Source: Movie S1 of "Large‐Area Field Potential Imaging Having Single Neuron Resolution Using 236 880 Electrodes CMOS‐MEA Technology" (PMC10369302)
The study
The authors use a chip with 236,880 densely packed electrodes (each about 11 µm wide, sensing area 5.5 × 5.9 mm) to record electrical activity in brain slices, cultured human and rat neurons, and human brain organoids.

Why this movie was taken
It is the brain slice recording. An acute 300 µm sagittal slice from a six-week-old C57BL/6NCrSlc mouse lies on the chip, perfused with low-magnesium (0.1 mM) artificial cerebrospinal fluid, used to induce epileptiform activity; no stimulation is described. Colour is the local field potential at each electrode (blue negative, green near zero, red positive; scale bar labelled from -100 to 100 µV), overlaid with a photo of the slice. It is not fluorescence. Single panel; printed labels mark Cortex, CA1, CA3 and DG (dentate gyrus); axes are in mm. Sampling 1 kHz, playback 20 fps; the printed clock runs from 158 to 499 ms in the usable frames.

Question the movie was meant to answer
Where and when do positive and negative potentials appear in the slice, and do they stay local or move within or between labelled regions?

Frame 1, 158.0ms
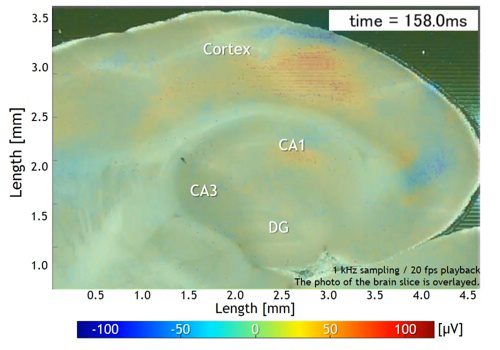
This slice preserves two layered circuits, the neocortex and the hippocampus beneath it, where the dentate gyrus (DG) projects to CA3 and CA3 to CA1. In both, pyramidal cells lie in parallel, so their synaptic currents add up into field potentials: synaptic inward current tends to make the surrounding fluid negative, and current returning elsewhere along the same cells makes it positive. Magnesium normally plugs NMDA receptors near resting potential; at 0.1 mM much of that block is lost, so recurrent excitation can recruit whole populations without stimulation. The recording asks where such activity arises and whether it spreads.

At 158 ms the cortex is already active. A broad positive field fills its middle depth, with a thin negative band above it at the pial surface. This pairing suggests a dipole along upright pyramidal cells, probably with inward current in superficial dendrites and return current deeper, although potential alone cannot locate the currents. A second, negative focus lies beyond CA1 toward the slice's rounded end, probably in caudal cortex or near the subiculum, flanked by small positive patches. CA1 shows only a weak positive patch with faint negativity above it, while CA3 and DG are near zero. One frame cannot show whether these foci are linked or spreading.

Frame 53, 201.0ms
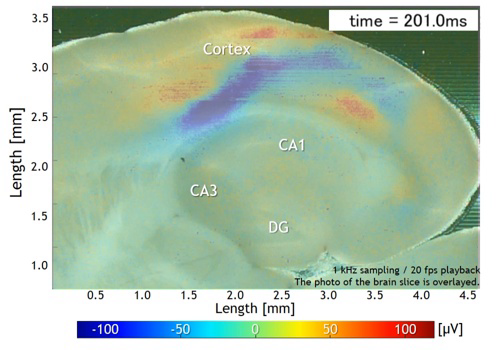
The cortex now carries a travelling population discharge. After the caudal focus sharpens into a brief negative-positive pair at 172 ms, a faint negativity in deep cortex near the white matter strengthens by 180 ms. It then expands toward the upper layers and splits along the cortex. By 201 ms the caudal arm has weakened, with positivity behind it in deep cortex, while the rostral arm has passed above CA3.

The rostral front covers roughly 0.5 mm in 7 ms, or about 70 mm/s. That is far too fast for spreading depression and similar to synaptically relayed waves in other disinhibited cortical slices. Probably each column's recurrent excitation, with NMDA receptors unblocked, ignites the next. The positivity ahead of the front and at the pia probably reflects return current, reversing the earlier depth pattern.

CA1's weak patch has faded, and CA1, CA3 and DG stay near zero, so the wave remains cortical. The caudal focus peaks as deep cortex begins to go negative, but timing alone does not show that it triggered the wave.

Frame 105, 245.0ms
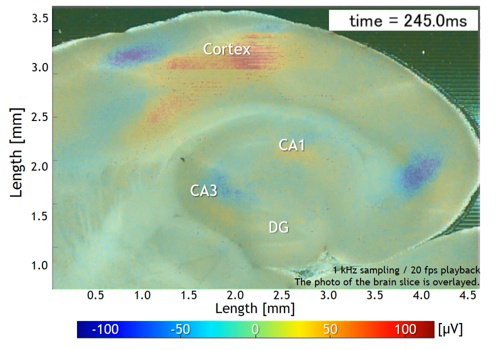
The cortical discharge is leaving the tissue it recruited first and moving rostrally, more slowly. Between 231 and 245 ms its upper-layer negative focus advances about 0.25 mm (roughly 20 mm/s) while the deep part fades, probably because recruitment is less efficient there. Positivity follows first in deep cortex, while the layers above are still negative, so it partly reflects return current. By 237 ms upper layers are positive too, beneath a thin pial negativity. Inhibition or after-hyperpolarization may contribute, but potential alone cannot say. This resembles the 158 ms pattern, so that may have been the tail of an earlier discharge.

The caudal focus fires again, forming a negative-positive pair at 231 ms, about 60 ms after its last, then a negativity that shifts outward. No second cortical wave has followed by 245 ms.

The hippocampus now joins: CA3 shows a weak negative-positive pair across its layers, probably recurrent synaptic input onto pyramidal dendrites. DG stays quiet; CA1 varies only faintly.

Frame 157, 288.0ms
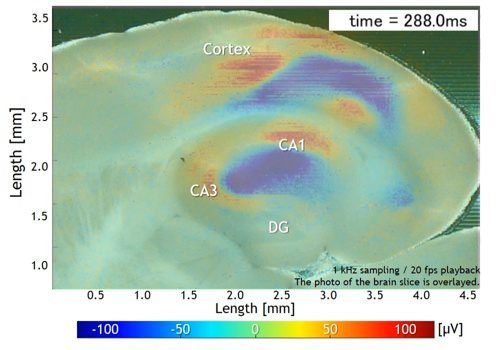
The cortex ignites a second wave while the hippocampus fires its first strong discharge. The old rostral focus creeps outward and fades by 266 ms. By then deep cortex near the white matter turns negative again, about 90 ms after the previous onset, probably once the circuit has recovered. Negativity climbs into upper layers and extends rostrally as before. By 288 ms it forms an arc, with positivity where the wave began. The caudal focus shows a clear negative-positive pair only at 281 ms, after deep cortex, which weakens the idea that it triggers each wave.

CA3's weak negativity spreads into CA1 as a continuous arc at 248-252 ms, the first sign of CA3-to-CA1 transmission, then fades by about 258 ms. A much larger event begins near CA3 at 275-279 ms, with positivity on CA3's outer side and negativity on its dendritic side. The negativity crosses CA1's dendritic zone by about 285 ms (roughly 0.12 m/s), with positivity along the cell-body side. This fits CA3 axons (Schaffer collaterals) exciting apical dendrites, with return current near the somata. DG stays near zero, so it does not visibly lead. Positivity separates the hippocampal and cortical negativities, so direct spread is unlikely, though a synaptic link remains possible.

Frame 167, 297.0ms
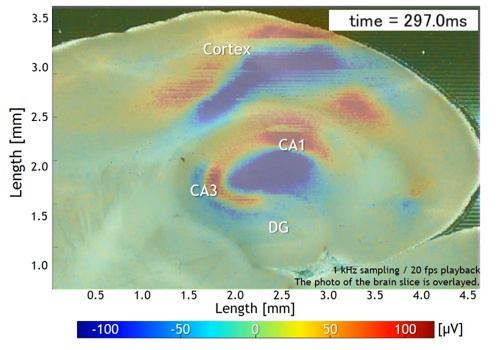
The second cortical wave advances rostrally while the hippocampal discharge stays in place and develops a clearer layered pattern. In cortex the caudal arm fades by about 292 ms. The rostral front moves roughly 0.65 mm in 9 ms (about 70 mm/s), as fast as the first wave and consistent with synaptic relay. It is slanted, with deep layers leading upper ones, as in the first wave, so deep layers probably help carry it. Positivity ahead moves with the front, as return current would, and deep positivity grows where this wave began.

CA1's dendritic negativity stays strong and the positivity along its cell-body side spreads, suggesting sustained synaptic input, probably prolonged by unblocked NMDA receptors. In CA3, a positive band strengthens from 292 ms, with a new negativity outside it that appears first at CA3's DG-facing end. That fits recurrent input to basal as well as apical dendrites, with return current or inhibition near the somata. Weak negativity now reaches toward DG, but could be conducted from CA3. Positivity still separates hippocampus from cortex. The caudal focus again forms a small, local pair.

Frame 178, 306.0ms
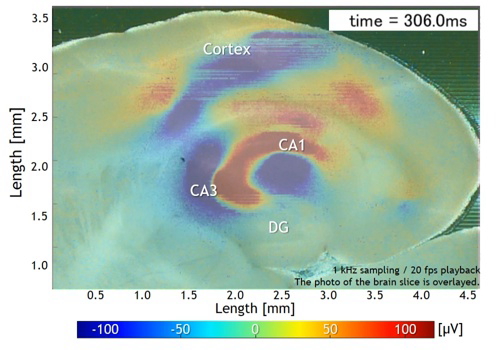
The hippocampal discharge reorganizes while cortex keeps relaying its wave. CA3 changes slowly until 302 ms, then within 4 ms its outer negativity grows into a broad crescent. Positivity expands inward and joins CA1's cell-body band, while the CA3 end of the dendritic negativity retreats. CA3's inner dendritic zone has reversed polarity, so apical input no longer dominates there. More likely, inward current now dominates near CA3's somata and basal dendrites, from synchronous firing or recurrent input, with return current or inhibition apically. This peak follows CA1's, so it cannot have started CA1's discharge; weaker, earlier CA3 output still could have. DG shows only weak negativity continuous with the surrounding hippocampal field.

Cortex's deep front advances about 0.4 mm rostrally (roughly 45 mm/s, slower than just before), while pial positivity gives way to negativity by 306 ms, probably as superficial dendrites become the sink. Only weak negativity now separates this front from CA3, but CA3's crescent grew in place, so cortical invasion is not shown.

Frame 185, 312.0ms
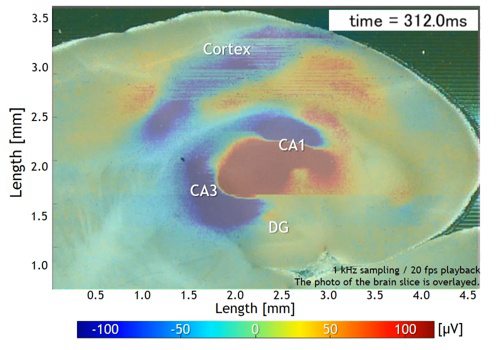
The hippocampal discharge now travels from CA3 into CA1 and reverses CA1's layered pattern. CA3's outer negativity extends along CA1's outer side by 308 ms and has covered about 1 mm by 312 ms (roughly 0.15-0.2 m/s), still short of CA1's far end. That is several times faster than the cortical wave, plausible for Schaffer-collateral conduction plus synaptic delay, and close to the CA3-to-CA1 speed of discharges in other low-magnesium mouse slices (about 0.18 m/s; PMC3960561). Meanwhile positivity closes in on CA1's dendritic negativity, which shrinks through 310 ms and is gone by 312 ms. Synchronous firing near CA1 somata and basal excitation probably now dominate, with return current apically; dendritic inhibition could add to that positivity. The order supports CA3 driving this second phase, whatever started the first. DG shows no comparable discharge, though the positivity's straight lower edge is probably a readout boundary, not an anatomical border.

Cortex's deep front advances rostrally at roughly 35 mm/s as upper-layer negativity weakens behind it. CA1's new negativity connects back to CA3, so it need not come from cortex.

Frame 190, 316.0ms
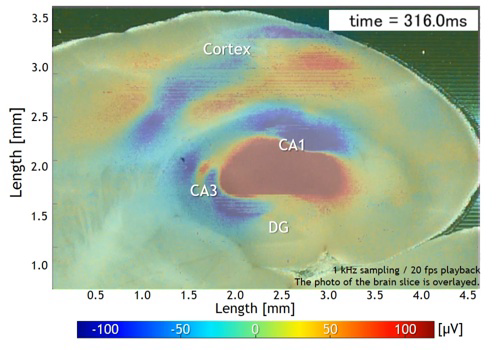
The hippocampal discharge is moving out of CA3 and toward the subicular end of CA1. CA3's outer negativity thins and, by 315-316 ms, a narrow positive strip splits its CA1-facing part into outer and inner bands. This strip may lie near the CA3 cell bodies: outward current there from basket-cell inhibition or after-hyperpolarization, with dendrites still receiving excitation, would fit, but passive return current is also possible.

CA1's outer negativity advances about 0.25 mm in 4 ms (roughly 60 mm/s), replacing the positivity beyond its far end. This slower advance suggests sequential recruitment within CA1. Positivity fills the remaining gap on the dendritic side, extending the reversed dipole distally. DG still shows no matching discharge.

Cortex's deep front continues rostrally but slows to roughly 20-30 mm/s. Behind it upper-layer negativity wanes and positivity strengthens beneath a persisting pial negativity, repeating the first wave's late pattern.

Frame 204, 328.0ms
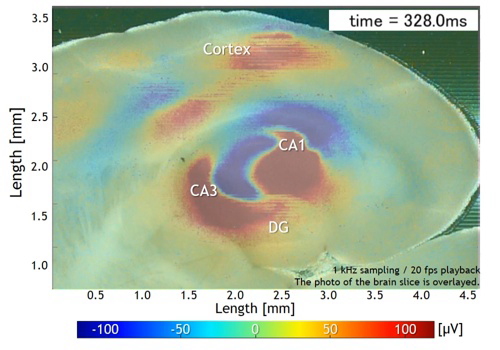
CA3 reverses its dipole again, and the reversal begins to spread into CA1. The positive strip within CA3 lengthens at 317 ms and widens to replace the outer negativity by about 322 ms. Only then does CA3's apical negativity, nearly lost at 320 ms, strengthen and broaden. That order favors outward current near CA3's somata (inhibition or after-hyperpolarization), followed by renewed recurrent excitation of apical dendrites, though the negativity could be partly passive return.

From 323 to 328 ms the inner negativity pushes CA1's dendritic positivity back roughly 0.3 mm (about 60 mm/s), probably a new Schaffer-collateral volley. At 328 ms CA1's inner and outer negativities close in on the shrinking upper edge of that positivity, leaving a narrow positive tongue between them. DG shows no separate discharge; a smaller positivity there is continuous with CA3's and may be conducted.

The cortical wave fades deep-first, as the first wave did, while deep positivity follows rostrally at roughly 35 mm/s and upper-layer positivity strengthens, shrinking the pial negativity.

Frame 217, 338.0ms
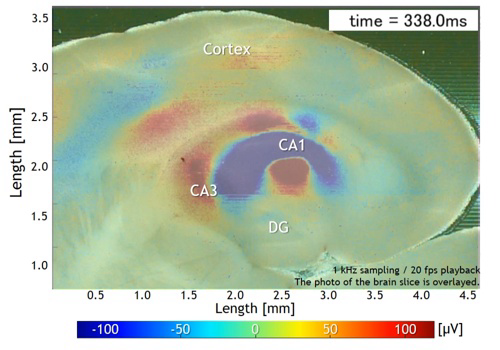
CA1 now completes the reversal that CA3 began, as a new wave of apical excitation sweeps toward its subicular end. The inner negativity extends along CA1's dendritic side and joins the remaining distal negativity by about 335 ms, forming a continuous arch by 338 ms around a shrinking island of positivity. Positivity on CA1's outer side appears only from about 333-335 ms, as the old outer negativity retreats distally at roughly 50 mm/s. Since apical negativity leads, a Schaffer-collateral volley with return current near the somata fits best; local inhibition could add to it. CA3 showed the opposite order. The narrow positive tongue between CA1's two negativities is gone by about 331 ms.

CA3's outer positivity fades from its DG end while inner negativity persists. Faint negativity near DG adjoins CA3's and may be conducted.

Cortex is winding down: upper-layer positivity fades, and deep positivity drifts rostrally at roughly 25 mm/s behind a weakening negativity.

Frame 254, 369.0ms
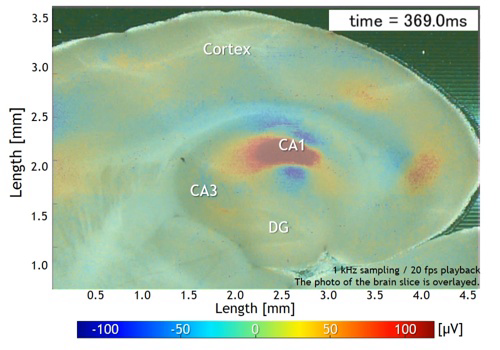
CA1's apical excitation peaks and then collapses from the CA3 side, ending the volley. By 343 ms negativity has swallowed most of the dendritic positivity, and outer positivity reaches CA1's far end, completing the dipole. The negativity then shrinks toward mid-CA1, its CA3-facing edge retreating at roughly 45 mm/s until 353 ms, then more slowly. Positivity replaces it on the apical side while outer positivity fades to weak negativity by 369 ms.

Unlike the 312 ms reversal, no strong CA3 crescent precedes this one. Dendritic inhibition or after-hyperpolarization is therefore more likely than a fresh volley, though some basal excitation is possible. The outer negativity borders deep cortex, so a contribution from there cannot be excluded.

A strip of negativity running from CA3 toward DG persists to 353 ms after CA3's main negativity has gone, so local activity near the hilus is now likelier than simple conduction.

The cortical wave fades at the rostral edge. The caudal focus re-forms its pair, with positivity appearing first, but no clear third cortical wave has followed.

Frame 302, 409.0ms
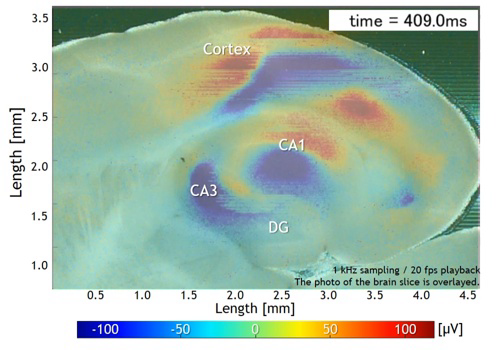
Cortex and hippocampus both start another discharge, repeating the earlier sequence. The caudal focus strengthens first, then deep cortex turns negative by 376 ms, about 110 ms after the previous onset, and a weak negative band links them. Caudal cortex could therefore be the initiator this time, although the order differed at 281 ms. The wave builds near the white matter until 389 ms, climbs into upper layers with positivity left behind, and sweeps rostrally at roughly 55 mm/s by 409 ms.

In CA1, apical positivity shrinks to a mid-CA1 patch and is nearly gone by 389 ms. Weak apical negativity then appears on its CA3-facing side and strengthens to 409 ms beneath somatic-side positivity, again as Schaffer-collateral excitation would. CA3's outer negativity emerges at its DG-facing end by about 390 ms and reaches the CA1-facing part only about 15 ms later, probably recruiting CA3 cells progressively. The first strong discharge also began at this end. DG shows only weak negativity continuous with CA3's.

Hippocampus again follows deep cortex by roughly 10-20 ms. The repeated lag makes coupling more plausible, but positivity separates their main negativities, and no connecting route is visible.

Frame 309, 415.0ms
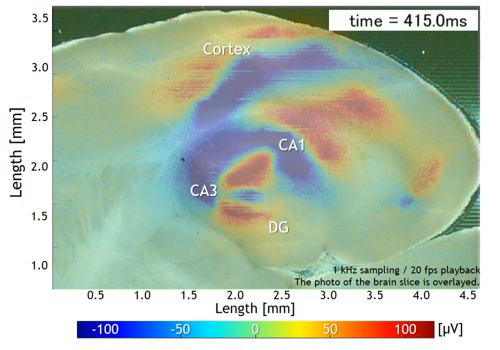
CA3 fires its strong synchronous discharge again and begins to drive it into CA1, as at 306-312 ms. From 410 ms positivity flares on CA3's dendritic side against the outer negativity, the same reversed dipole that suggests inward current near somata and basal dendrites with apical return. The outer negativity reaches CA1 by 413 ms and joins CA1's leftover apical negativity, so the two look like one arch by 415 ms. The outer front itself advances about 0.35 mm in 4 ms (roughly 0.1 m/s), slower than in the previous cycle. The apical positivity expands toward CA1, whose apical negativity narrows from the CA3 side.

CA3's DG-facing end, active first, also flips first: its outer negativity turns positive at 414-415 ms, with a small negative patch inside. Outward current there, from inhibition or after-hyperpolarization, is likely, so recovery probably trails the discharge along CA3. DG itself shows no matching event.

The cortical deep front advances rostrally at roughly 70 mm/s. Weak negativity now bridges it to the hippocampal arch, but that arch grew from CA3. CA3's burst follows deep-cortical onset by roughly 35-40 ms in both cycles, which is compatible with coupling but does not prove it.

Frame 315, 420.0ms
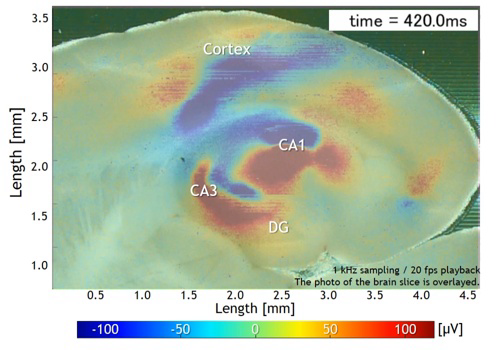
The hippocampal discharge passes into CA1 while CA3 starts to recover behind it. CA1's outer negativity advances about 0.3 mm toward the subiculum by 420 ms (roughly 60 mm/s, as late in the previous cycle's spread). Its leftover apical negativity, which formed the far limb of the arch, shrinks and is gone by about 419 ms. Apical positivity fills that zone and meets the positivity beyond it, again fitting inward current near somata and basal dendrites with apical return.

CA3's positive reversal spreads up its outer side from the DG-facing end at about 0.1 m/s. The small inner negativity grows with it and joins CA3's remaining negative band. Here the two develop together, so somatic inhibition or after-hyperpolarization and renewed apical excitation with return current both fit. DG shows only a smaller positivity continuous with CA3's.

Cortex's deep front keeps moving rostrally at roughly 45 mm/s. Pial positivity gives way as upper-layer negativity extends outward, probably as superficial dendrites become the sink.

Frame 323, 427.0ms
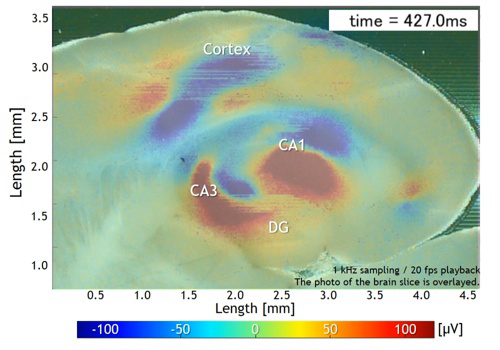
CA1's discharge reaches the subicular end while CA3's recovery briefly falters. CA1's outer negativity advances about 0.35 mm between 420 and 424 ms (roughly 90 mm/s), then stops there. It clears from the CA3 side, where weak positivity appears by 426-427 ms. Apical positivity has merged with the distal patch by 422 ms and then withdraws from CA3, so the reversed dipole is probably a moving zone of active cells with recovery behind it.

CA3's outer positivity retreats at 422-424 ms while negativity regrows at its CA1-facing end and the inner negativity shrinks. By 427 ms both have re-expanded, so the reversal is not a steady spread. Some CA3 cells probably fired again before inhibition or after-hyperpolarization prevailed. The coupled changes could mean one dipole, but two overlapping currents are also possible. DG shows no separate discharge.

Cortex's deep front slows to roughly 35 mm/s. Behind it, caudal upper layers turn positive beneath a remnant of pial negativity, and deep positivity follows, as in the previous wave.

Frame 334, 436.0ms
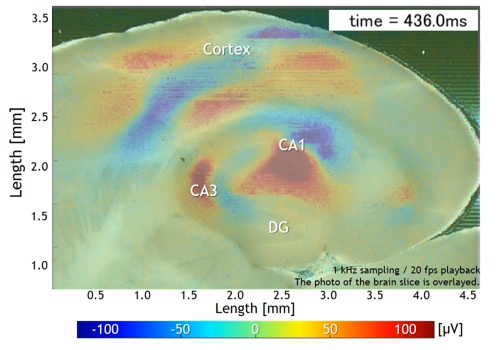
CA3's discharge is winding down, and by 436 ms it has not launched the strong apical volley into CA1 seen at this stage of the previous cycle. CA3's inner negativity fades sharply from 428 to 431 ms, while its outer positivity stays strong to 432 ms and then shrinks from the DG-facing end. That mismatch argues against a single dipole. Somatic inhibition or after-hyperpolarization probably sustains the positivity.

CA1's outer negativity, already at the subicular end, contracts from the CA3 side until about 430 ms, then broadens in place. Apical positivity, instead of being pushed back, spreads toward CA3 and sends a tongue toward the somatic side, so return current or dendritic inhibition now faces little visible excitation. Only a faint negative patch appears on CA1's CA3-facing side by 436 ms, perhaps the start of a weak volley. DG stays quiet.

Cortex's deep front continues rostrally at roughly 35 mm/s as upper-layer negativity weakens. Positivity strengthens in deep layers behind it and caudal upper layers, while pial negativity shifts rostrally, repeating the earlier late pattern.

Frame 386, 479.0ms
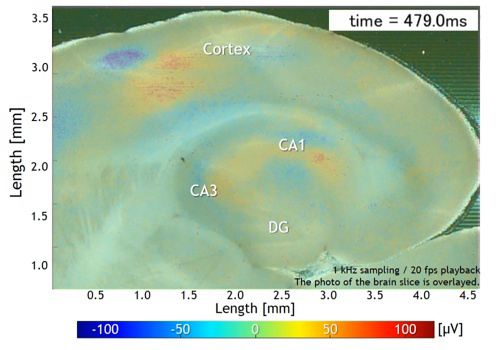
CA1 receives an apical volley, but a much weaker one than in the previous cycle. Negativity appears on CA1's CA3-facing side and, by 439 ms, as a thin strip in mid-CA1. Both fuse by about 445 ms with a remnant near the subiculum, beneath positivity near the somata, as Schaffer-collateral excitation would produce. The near-simultaneous start suggests input arriving broadly rather than a front creeping along CA1. At its peak around 450 ms the strongly negative area is only about one-fifth of that at 343-347 ms, so CA3 probably delivers less drive. Some outer negativity survives beyond it, so older basal or deep-cortical currents may still overlap. The sink withdraws from the CA3 side to weak remnants by 471 ms, leaving little of the apical positivity seen last cycle. A CA3-hilar negative strip reappears at 440-450 ms, then fades; DG shows no discharge of its own.

Cortex's deep negativity fades while its upper-layer focus moves rostrally at about 30 mm/s, then slows to roughly 10 mm/s. At 479 ms a faint deep negativity appears near the white matter, but more than 1 mm rostral of where the earlier waves began, in tissue the last wave has just crossed. It may be a slow after-potential rather than new ignition. The caudal focus is weak.

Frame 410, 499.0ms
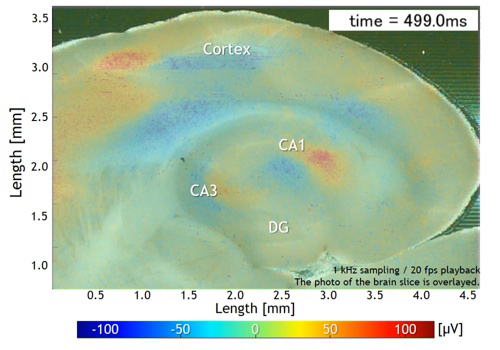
Cortex ends its third wave and develops a broad, weak deep negativity, but no new travelling wave is visible by 499 ms. The negativity strengthens near the white matter by 485 ms and then changes slowly, reaching only about -40 µV where the waves exceeded -100 µV. It spans roughly 1 mm and lies more than 1 mm rostral of the deep site where all three waves began, in tissue that was positive just before. A fainter version followed the second wave at 361-372 ms. A slow after-potential in recently active cortex is therefore at least as likely as ignition of a fourth wave. Deep cortex at the old ignition site turns only faintly negative, and weak upper-layer negativity extends rostrally by 493 ms. The old rostral focus fades, then flips positive between 485 and 489 ms; after-hyperpolarization or return current could explain this. The caudal focus stays weak.

The hippocampus shows only weak activity: CA3's outer negativity grows toward its DG-facing end from about 489 ms, opposite inner positivity. CA1's apical negativity shrinks, then regrows by 499 ms, with positivity beside it toward the subiculum. The layout resembles the build-up to the last CA3 burst, but is weaker, and no burst is visible yet. DG stays quiet. Waves travel within each region, but none visibly crosses between them.

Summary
Low magnesium relieves NMDA-receptor block, so recurrent excitation can probably recruit aligned pyramidal cells into synchronous discharges. Their synaptic and return currents make paired negative and positive fields.

Cortex was active at 158 ms, and deep-cortical negativity began near 172, 265 and 374 ms at about the same site. All three waves climbed into upper layers and swept rostrally at roughly 20-70 mm/s. A weak, more rostral deep negativity from 479 ms did not travel by 499 ms and may be an after-potential.

Hippocampus showed only weak activity in the first cycle, a faint CA3 negativity spreading into CA1 at 245-252 ms, then discharged strongly twice. CA1's dendritic zone turned negative by 285-297 ms. CA3's outer negativity surged at 302-306 ms and spread into CA1 by 312 ms, reversing its dipole. Apical negativity then returned, forming an arch by 338 ms. From 409 ms CA3 and CA1 repeated this, but the second apical volley (439-450 ms) was much weaker. Schaffer collaterals probably carry these volleys, while inhibition or after-hyperpolarization probably helps end them. Hippocampal activity was weak at 499 ms.

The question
The movie answers this partly. It clearly shows where and when potentials appear, and movement within cortex (180-245, 280-320 and 389-463 ms), from CA3 into CA1 (245-252, 306-312 and 411-420 ms), and along CA1 toward the subiculum (312-317, 328-338 and 417-424 ms). The caudal focus fires repeatedly but stays local. DG shows no clear discharge of its own: its potentials are smaller and continuous with neighbouring hippocampal fields, apart from possible local activity near the hilus (338-353 and 440-450 ms). A fixed amplitude step just above DG, probably from readout, may understate them.

No wave visibly crosses between cortex and hippocampus. At 297 ms positivity separates their negativities; at 420 ms weak negativity bridges them, but the hippocampal part grew from CA3. Potential alone cannot separate local synaptic currents from return current or show causation.

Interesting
1. CA1's dipole reverses repeatedly within a discharge: apically negative at 297 ms, reversed by 312 ms and negative again by 343 ms; the same order recurs at 409, 420 and 445 ms, ending more weakly. Mid-CA1 flips polarity about every 25-35 ms, so apical excitation returns roughly every 55-65 ms. The reversals are clear, but whether each is a fresh CA3 volley is uncertain. Current-source density, CA1 patch recordings and cutting the Schaffer collaterals would test it.

2. CA3's strong burst follows deep-cortical onset by roughly 35-40 ms in the last two cycles. This could reflect coupling or coincidentally similar rhythms, and the 172 ms onset was followed only by weak CA3 activity about 70 ms later. Confidence is low with two events. Longer recordings, then cutting cortex from hippocampus, would test it.

3. In both strong discharges CA3's outer negativity begins at its DG-facing end (about 290 and 390 ms) without a visible DG discharge, so CA3 may ignite there through its own recurrent synapses. In other low-magnesium mouse slices, brief interictal discharges start in CA3a, whereas ictal discharges arriving from entorhinal cortex pass DG, then CA3c, then CA1 (PMC3960561). The order here resembles the second route, so a sparse DG relay is a real alternative. Confidence is low to moderate. Granule-cell calcium imaging and severing or silencing the mossy fibres would test it; DCG-IV would help but isn't fully specific.

